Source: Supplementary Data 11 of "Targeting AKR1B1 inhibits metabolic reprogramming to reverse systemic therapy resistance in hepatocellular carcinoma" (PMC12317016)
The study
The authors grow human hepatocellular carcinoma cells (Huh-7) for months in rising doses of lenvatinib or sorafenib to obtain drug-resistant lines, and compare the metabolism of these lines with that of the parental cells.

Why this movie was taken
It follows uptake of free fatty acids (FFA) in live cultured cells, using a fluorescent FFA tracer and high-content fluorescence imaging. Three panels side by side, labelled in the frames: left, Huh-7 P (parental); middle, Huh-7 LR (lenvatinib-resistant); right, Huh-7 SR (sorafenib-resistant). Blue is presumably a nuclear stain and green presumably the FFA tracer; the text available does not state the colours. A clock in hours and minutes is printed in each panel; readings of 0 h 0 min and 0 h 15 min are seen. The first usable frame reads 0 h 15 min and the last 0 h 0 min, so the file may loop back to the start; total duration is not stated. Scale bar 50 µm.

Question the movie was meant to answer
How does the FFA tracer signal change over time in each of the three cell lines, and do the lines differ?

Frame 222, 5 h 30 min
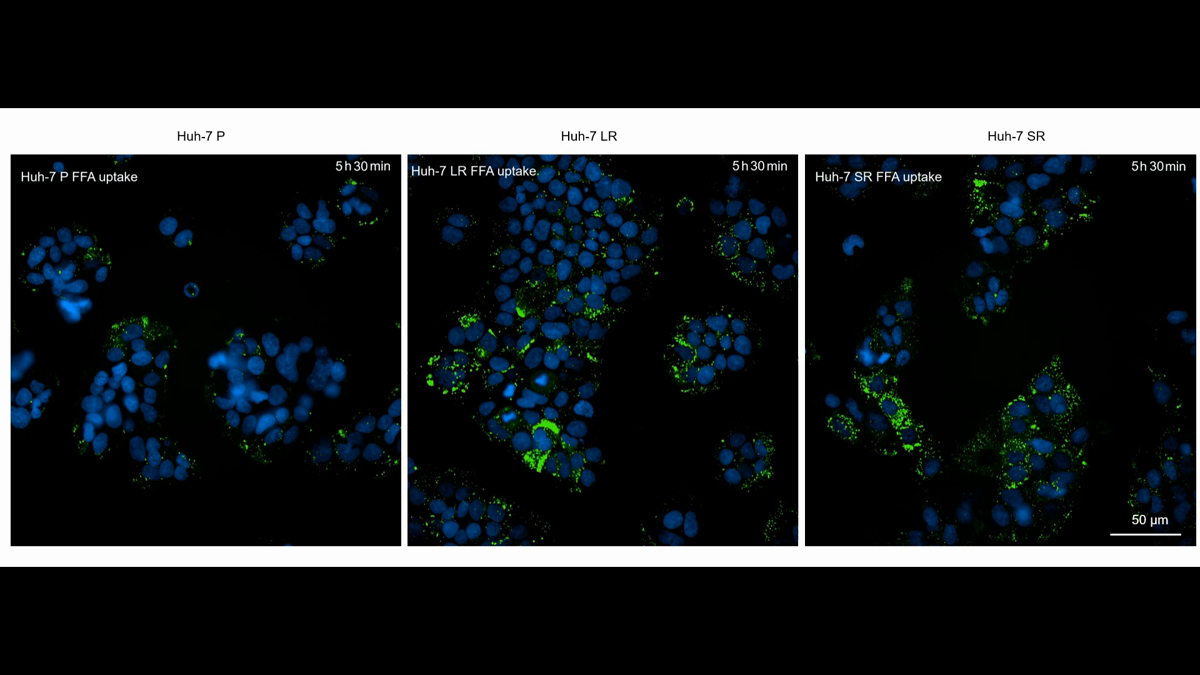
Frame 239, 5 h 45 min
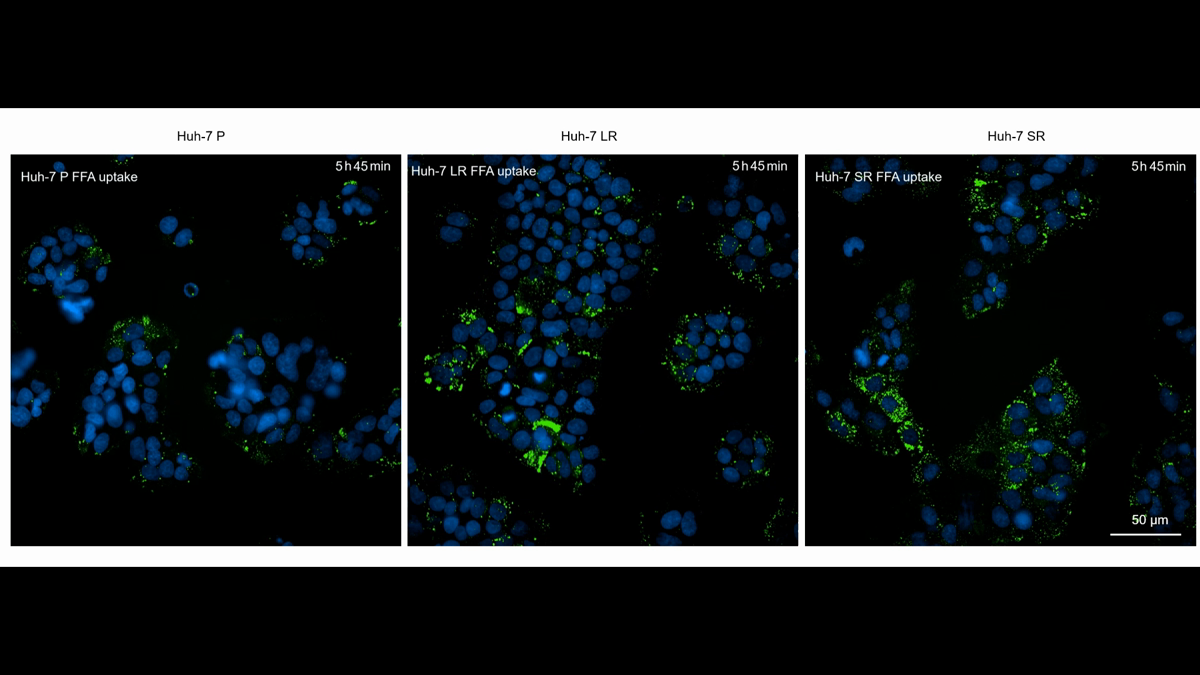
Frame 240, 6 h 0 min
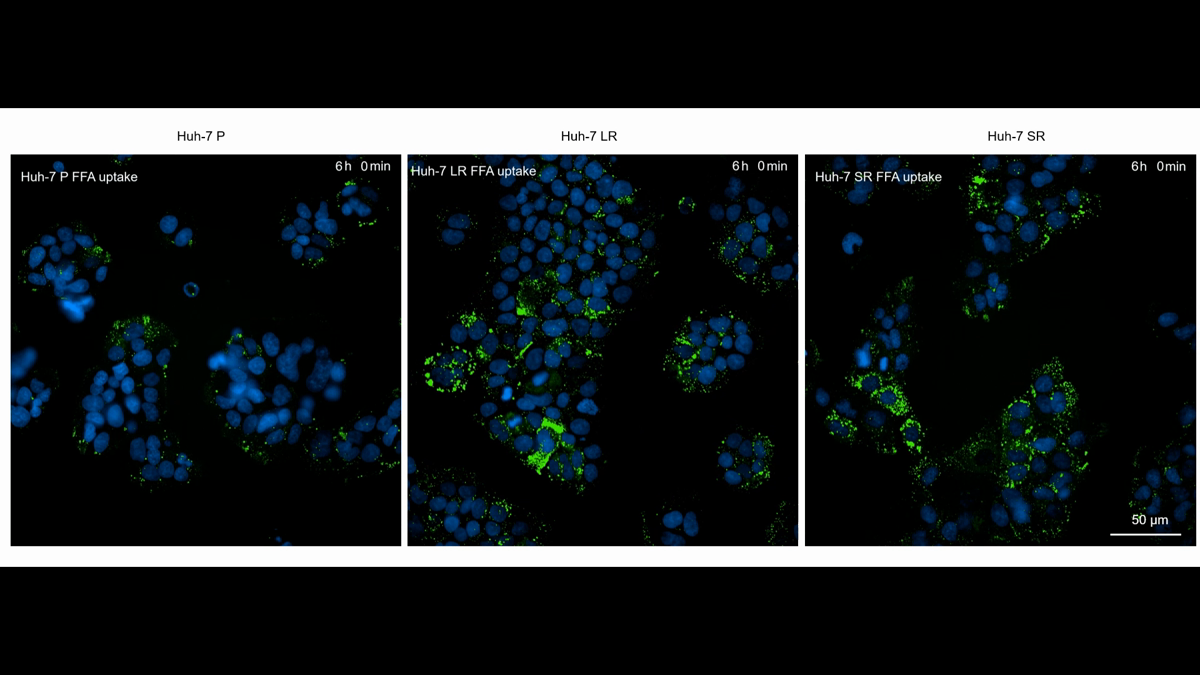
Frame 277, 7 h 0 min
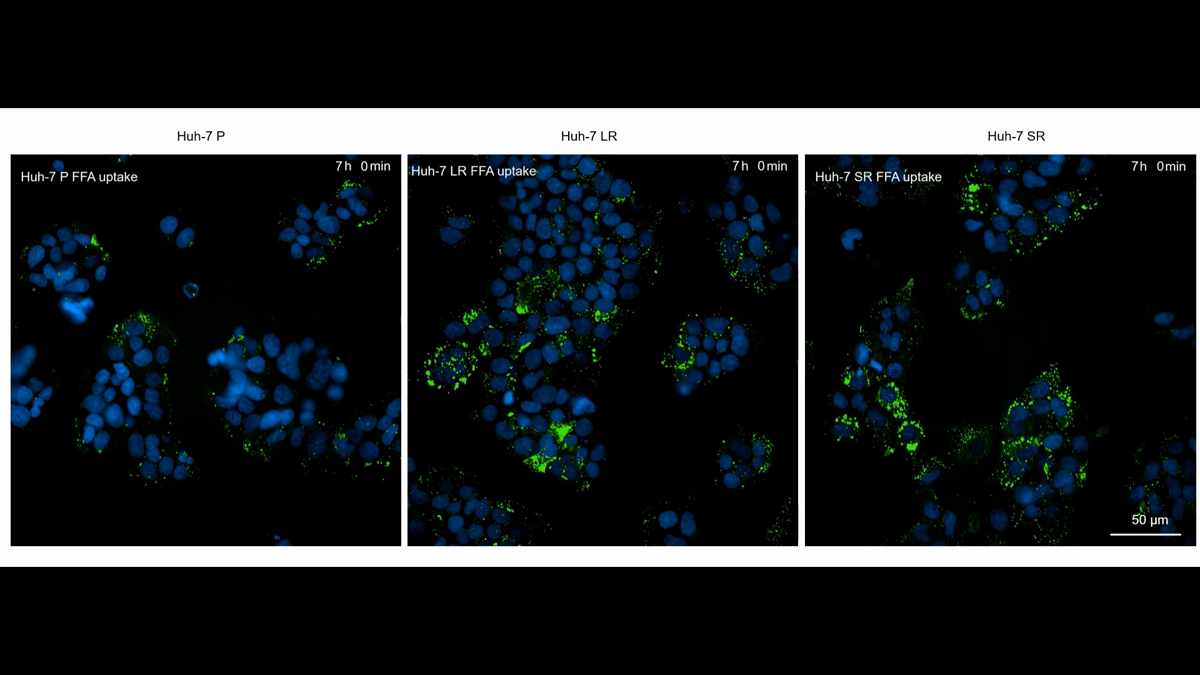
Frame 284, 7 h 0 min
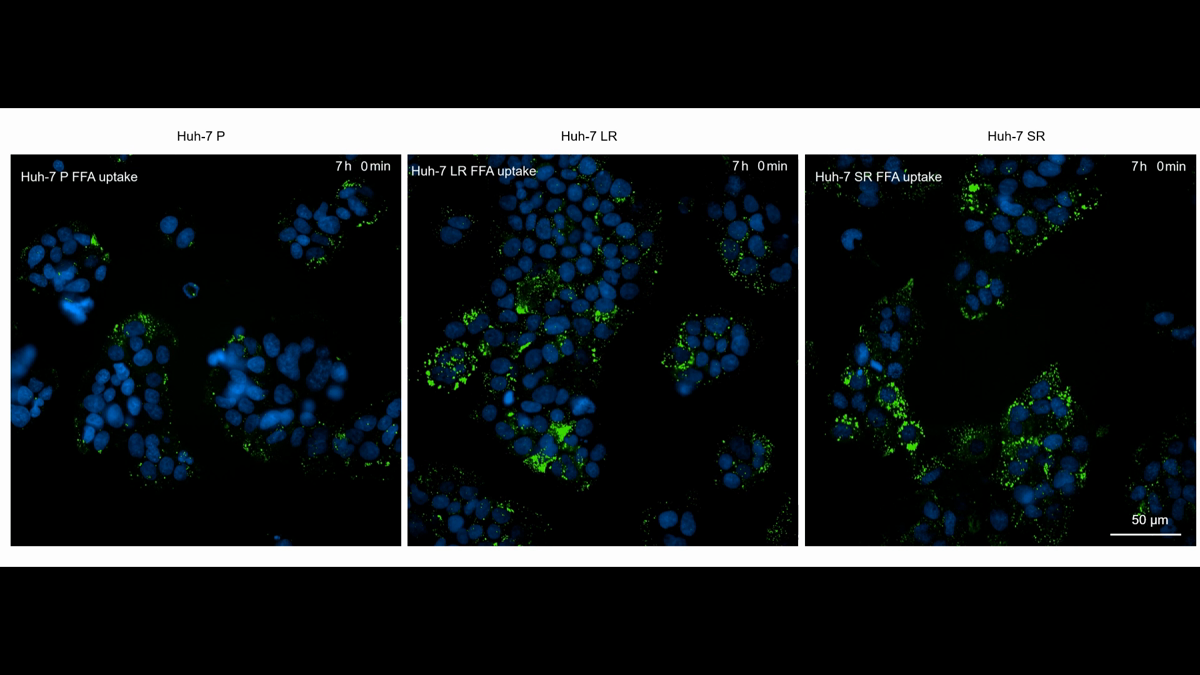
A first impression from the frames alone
Dispersed tracer puncta in a parental edge cell gather into one compact, bright mass. Seen: from about 3 h 45 min to 5 h 15 min this edge region holds many separate puncta around a dim nucleus. Between about 5 h 45 min and 6 h 45 min they become a tight, bright clump that persists to 7 h 15 min, while the other parental regions stay flat or weaken. The notes mention only a labelled edge region, not this dispersed-to-clustered switch. Inference: droplets or endosomes may be drawn together by dynein, as in lysosome clustering or lipophagy, or droplets may fuse. Alternatively the cell may retract or round up and pile its cytoplasm into a smaller area. Even a poorly accumulating line can thus reorganise its store abruptly.

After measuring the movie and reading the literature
One cell's scattered fat label becomes one clump
In one parental liver-cancer cell region, scattered specks of a fluorescent fat tracer drew together over about an hour into a small bright clump, and an automatic search flagged a few similar gatherings in the drug-resistant lines too; what causes it is untested.

What cannot be tested comes first. There is no membrane, droplet or lysosome marker, no focus series and no inhibitor, so neither the cause of this event nor the cell that owns the clump can be established. It is one event at one site in one parental field.

The observation itself is real. Tracer lies in scattered puncta above a weakly stained nucleus until about 5.5 h, draws together at 5.75-6.5 h and stays as a wedge to 7.25 h. The brightest patch rises 2.4-fold, the area holding half the signal halves, and the perinuclear site loses signal (7125 to 2031) as the wedge gains it (922 to 8629). Nothing saturates in the clump and sharpness elsewhere in the island does not jump.

The reader's own test was constant against rising total. The answer is mixed and partly unfavourable: the total rises 1.27-1.39 times with little or no threshold and 1.55-1.61 times with a high one, whatever the margin of the region. Perinuclear loss covers about two thirds of the wedge's gain. Regrouping is therefore the larger part of the change, but new signal contributes. Labelled extent shrinks from 257 to 219 um2, continuing a decline from 283 at 4.5 h, so that part is gradual.

The mass moves outward, from 8.5 to 13.4 um from the dim nucleus, which gives no support to perinuclear gathering by dynein. I lean to local cell-shape change (about 45%) over active organelle clustering (about 35%). The margin is small, and the neighbour nucleus showed no measurable deformation.

It is not clearly special to this cell. A search that recovers the parental event flags 1 of 39 parental site-times, 2 of 229-235 in LR and 7-9 of 159-160 in SR. These were not each confirmed by eye, and I draw no difference between lines. A narrower search failed to find the known event and is discarded. The claim that other parental regions stay flat is only partly right: the upper-right island rose from 12.2k to 19.6k.

The paper's passages use the movie only for uptake. Fig. 3e shows static droplets. Supplementary Fig. 18 could not be opened. The nearest opened paper, PMC3692517, describes droplet clustering and dispersion in engineered cells. What remains new is one spontaneous, outward-shifting example, of low interest without markers.

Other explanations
1. Active clustering of droplets or endosomes in a cell of unchanged outline, about 35%. For: discrete puncta converge in about an hour; droplet clustering is well known. Against: the mass moves away from the dim nucleus, while the known perilipin-1 clusters are near the nucleus. Weak objection, since the organising centre was not seen and the dim nucleus may not be the owner. Untested: inhibitors.
2. A second loaded cell or process sliding in, about 10%. For: the total rises and the mass ends against another nucleus. Against: the patch appears to move continuously between images.
3. New uptake alone, about 6%. For: total rises 1.3-1.6x. Against: the brightest patch rises 2.4x while the perinuclear site falls by 5.1k.
4. Focus, gain or compression, about 4%. Against: no matching jump elsewhere. A very local focus change is not excluded without a z-series.
Droplet fusion and lipophagy cannot be separated from rival 1.

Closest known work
Nearest opened: PMC3692517 (passages). Perilipin-1 droplets form dense clusters near one pole of the nucleus in HEK293 cells and disperse within an hour of isoproterenol, needing microtubules. Same: dispersed and clustered states on an hour scale. Differs: engineered cells, drug-driven, dispersion is the direction studied, clusters perinuclear.
PMC3764060 (passages): droplets range from dispersed to tightly packed; AUP1 promotes clustering; A431 cells cluster without overexpression. Differs: protein manipulation, no event followed in one cell in the passages read.
PMC4849650 (passages): live BODIPY-C12 tracking into placental droplets, and it cites storage in hepatocyte droplets. Differs: no gathering event in the passages read.
Abstracts only: PMC4446796, droplets disperse in starvation, the opposite direction; PMC4947189, septin 9 and perinuclear accumulation.
Left as new: one spontaneous, outward-shifting gathering of a fatty acid tracer in a parental Huh-7 edge region. A small addition.

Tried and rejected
Withdrawn from my first version: that resistant lines do this earlier and more often (not borne out, a check: LR is no more frequent than parental). Counts of dense masses (1 P, 10 LR, 11 SR at 7.25 h) describe load, not gathering events.
First event search with a 10 um disk found 0 events in P and LR and 1 in SR, but also missed the known parental event, so it counts for nothing either way; the wider search recovers it.
Not supported: Hoechst-dim cells load more (rank correlation -0.20 to 0.18, all p > 0.05); deformation of the neighbour nucleus; gathering toward the dim nucleus. Saturation or general refocus not seen.

